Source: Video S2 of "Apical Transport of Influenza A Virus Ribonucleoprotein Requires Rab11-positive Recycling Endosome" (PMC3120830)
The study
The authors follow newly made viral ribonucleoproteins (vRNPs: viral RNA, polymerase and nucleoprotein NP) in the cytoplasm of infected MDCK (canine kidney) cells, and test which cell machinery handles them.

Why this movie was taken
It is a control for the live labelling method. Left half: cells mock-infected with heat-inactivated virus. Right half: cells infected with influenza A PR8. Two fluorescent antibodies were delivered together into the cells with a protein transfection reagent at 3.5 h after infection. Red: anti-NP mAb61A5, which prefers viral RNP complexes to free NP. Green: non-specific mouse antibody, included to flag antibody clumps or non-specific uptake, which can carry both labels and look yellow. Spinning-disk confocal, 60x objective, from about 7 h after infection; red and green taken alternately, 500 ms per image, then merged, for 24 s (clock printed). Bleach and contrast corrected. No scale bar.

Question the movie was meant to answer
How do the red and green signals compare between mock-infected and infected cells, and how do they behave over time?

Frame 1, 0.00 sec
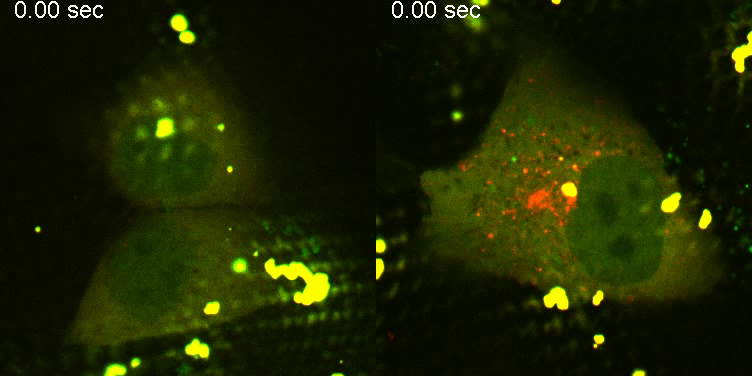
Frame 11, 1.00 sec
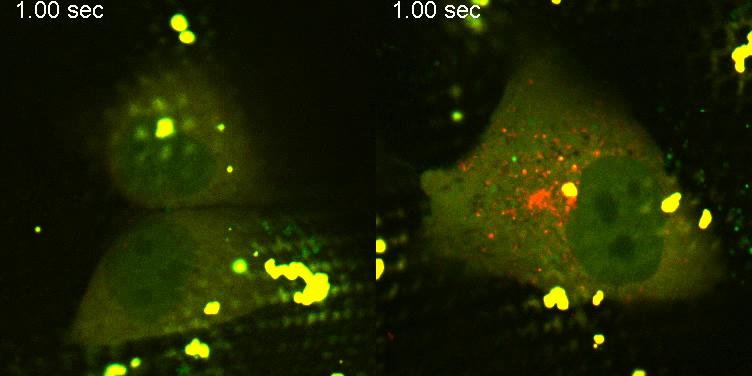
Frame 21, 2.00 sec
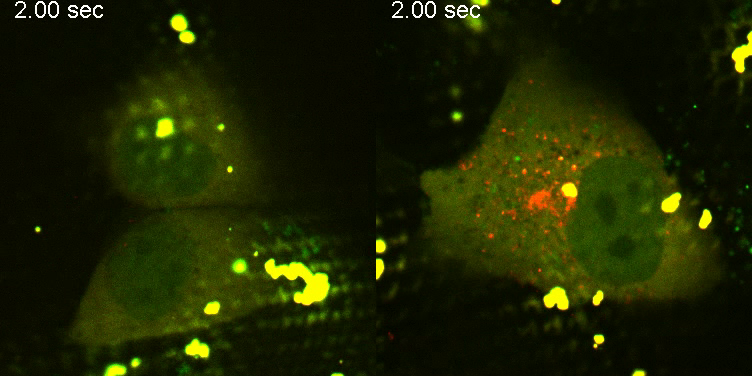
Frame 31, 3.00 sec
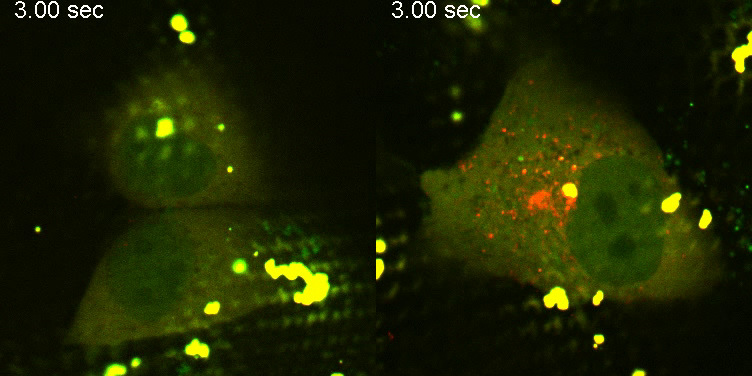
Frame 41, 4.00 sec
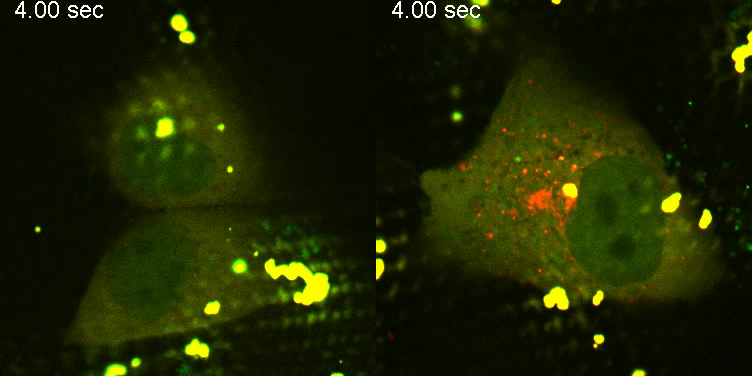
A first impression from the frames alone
Slow persistent drifts are hidden by calling puncta 'held' from one second to the next. Seen, by eye across the sheets: the anti-NP punctum near the lower margin is nearly still until about 14 s, then creeps steadily inward, roughly half a micrometre by 24 s. The control-antibody punctum, after its outward run, creeps inward from about 8 to 20 s, roughly 1.5 to 2 µm in small steps. The particle outside the upper-left margin shifts slowly toward the cell throughout. The bright anti-NP punctum on the far side of the cluster and the aggregates at the lower margin barely move, so stage drift is a poor explanation. Distances assume a 10–15 µm nucleus. Established: actin retrograde flow and cell contraction move material at around micrometres per minute. Inference: some 'tethered' vRNPs may ride a slowly flowing cortex or membrane, a third behaviour beside confinement and hops.

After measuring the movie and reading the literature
Slow creeping spots, but no shared flow found
Three spots picked by eye in and beside one infected cell do move slowly, but in unrelated ways, the steadiest one slides along the cell edge rather than toward the cell, and 41 tracked viral spots show no common flow, although a few slow riders cannot be excluded.

Live cells carry small cargoes that dash, pause and jiggle. The first reader saw three spots that seemed to creep, and suggested that some viral ribonucleoproteins ride a slowly flowing cortex. I tested the creeping and the shared flow separately, in the one infected cell shown.

What could not be tested comes first: there is no actin label or drug, and 24 seconds is short. The cause of any slow movement is therefore untested.

The creeping is partly real. The movie holds 25 images a second apart, stable to about 0.2 pixel. The anti-NP spot near the lower margin moves 4.4 pixels in its last 10 seconds, in jerks. The video blocks around it were not frozen. The control-antibody spot dashes outward and returns 14 pixels in steps; lacking anti-NP specificity, it says nothing about viral particles. The clump outside the upper-left margin glides smoothly for 3.2–3.5 pixels, but parallel to the margin: its distance to the edge is 31.3 pixels at the start and 31.5 at the end.

A general flow is not found. My first count of 54 tracks included 13 beside saturated clumps, which I removed. Of the remaining 41, none beats a random walk built from its own steps, but that test is weak: an added flow of 3 pixels was caught in only 5 of 41. The stronger test is whether neighbours move together. They do not (mean cosine -0.01), while an added flow of 2 pixels gives 0.28. A shared flow of that size is excluded; about 1 pixel, or a flow carrying only a few spots, is not.

Some results lean the other way. The 41 spots show a weak inward trend (0.62 pixel, p 0.056), and 4 of the 6 nearest the edge moved inward. In Video S1, 8 of 68 tracks are persistent where 3.4 are expected, with weak local agreement. Ordinary intermittent transport predicts some slow directed movers. Mock-infected cells also shift slowly without viral particles.

The paper reports runs and pauses. Its rule for a motile event requires more than 0.13 µm/s, so creeping like this would count as a pause; the first reader's title is fair to that extent. Slow drift of surface particles and slow or stalled viral cargo are published. I conclude that the three spots are best read as ordinary, unrelated motions, and that a third class of vRNP behaviour is not supported here, though a minority is not ruled out.

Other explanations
Rival 1, cortical actin flow or contraction carrying some tethered vRNPs. Against: no neighbour coherence, margin moves ≤1 px, lower aggregates ≤0.3 px. For: weak inward trend (p 0.056), 4 of 6 edge puncta inward, lower punctum exponent 1.5, S1 excess and weak S1 near-neighbour agreement. About 0.1 for a minority of puncta; a flow of 2 px or more shared by most is excluded.
Rival 2, the outside clump alone rides actin on an unseen extension. For: smooth, about 1 µm/min, within the 1–5 µm/min quoted for retrograde flow. Against: no extension seen there at high gain, path parallel to the margin. About 0.3; loose sliding or rolling is equally open.
Rival 3, stage drift: ≤0.2 px, excluded for these three; small whole-cell shifts do occur.
Rival 4, focus change: the clump's area is stable (62→65 px) and its neighbour stays. About 0.1 for that particle.
Rival 5, codec freeze giving "still then creep": pixels keep changing. About 0.03.

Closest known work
PMC2518865 (passages opened), nearest for the outside particle: HPV-16 on HeLa cells shows confined motion with slow drift, and directed motion at 2.2 µm/min on actin protrusions; beads are cited as doing the same. Same: slow steady drift at similar speed. Differs: actin imaged and blocked.
PMC2777510 (passages opened): review giving diffusion, actin-dependent drift and confinement as standard classes of surface virus motion.
PMC6946661 (passages opened), nearest for vRNPs: Rab11A and influenza vRNP tracking, more stalling on infection; latrunculin A raises Rab11A speed and lowers arrest. Same: stalled or slow cargo. Differs: no flow analysis.
PMC9262236 (passages opened): most RSV RNPs move slowly with sudden turns, about 10% fast and directed.
PMC5680169 (opened for keywords, no match).
Left as new: nothing established.

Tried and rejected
The 54-track count included 13 clump-adjacent tracks that diluted the inward trend (p 0.22 then, 0.056 now); replaced by the 41-track count. Dense window matching of first against last images was dominated by bright objects. The first mock-half pass used wrongly scaled coordinates and was redone; its 12–21 px displacements are taken as jumps between neighbouring spots, not checked by eye. A red speck outside the lower left could not be tracked. S1 was first analysed without drift subtraction, then corrected. The S1 and mock-half tracks were not given an injected-flow test. The pixel size is assumed from a 10–15 µm nucleus.

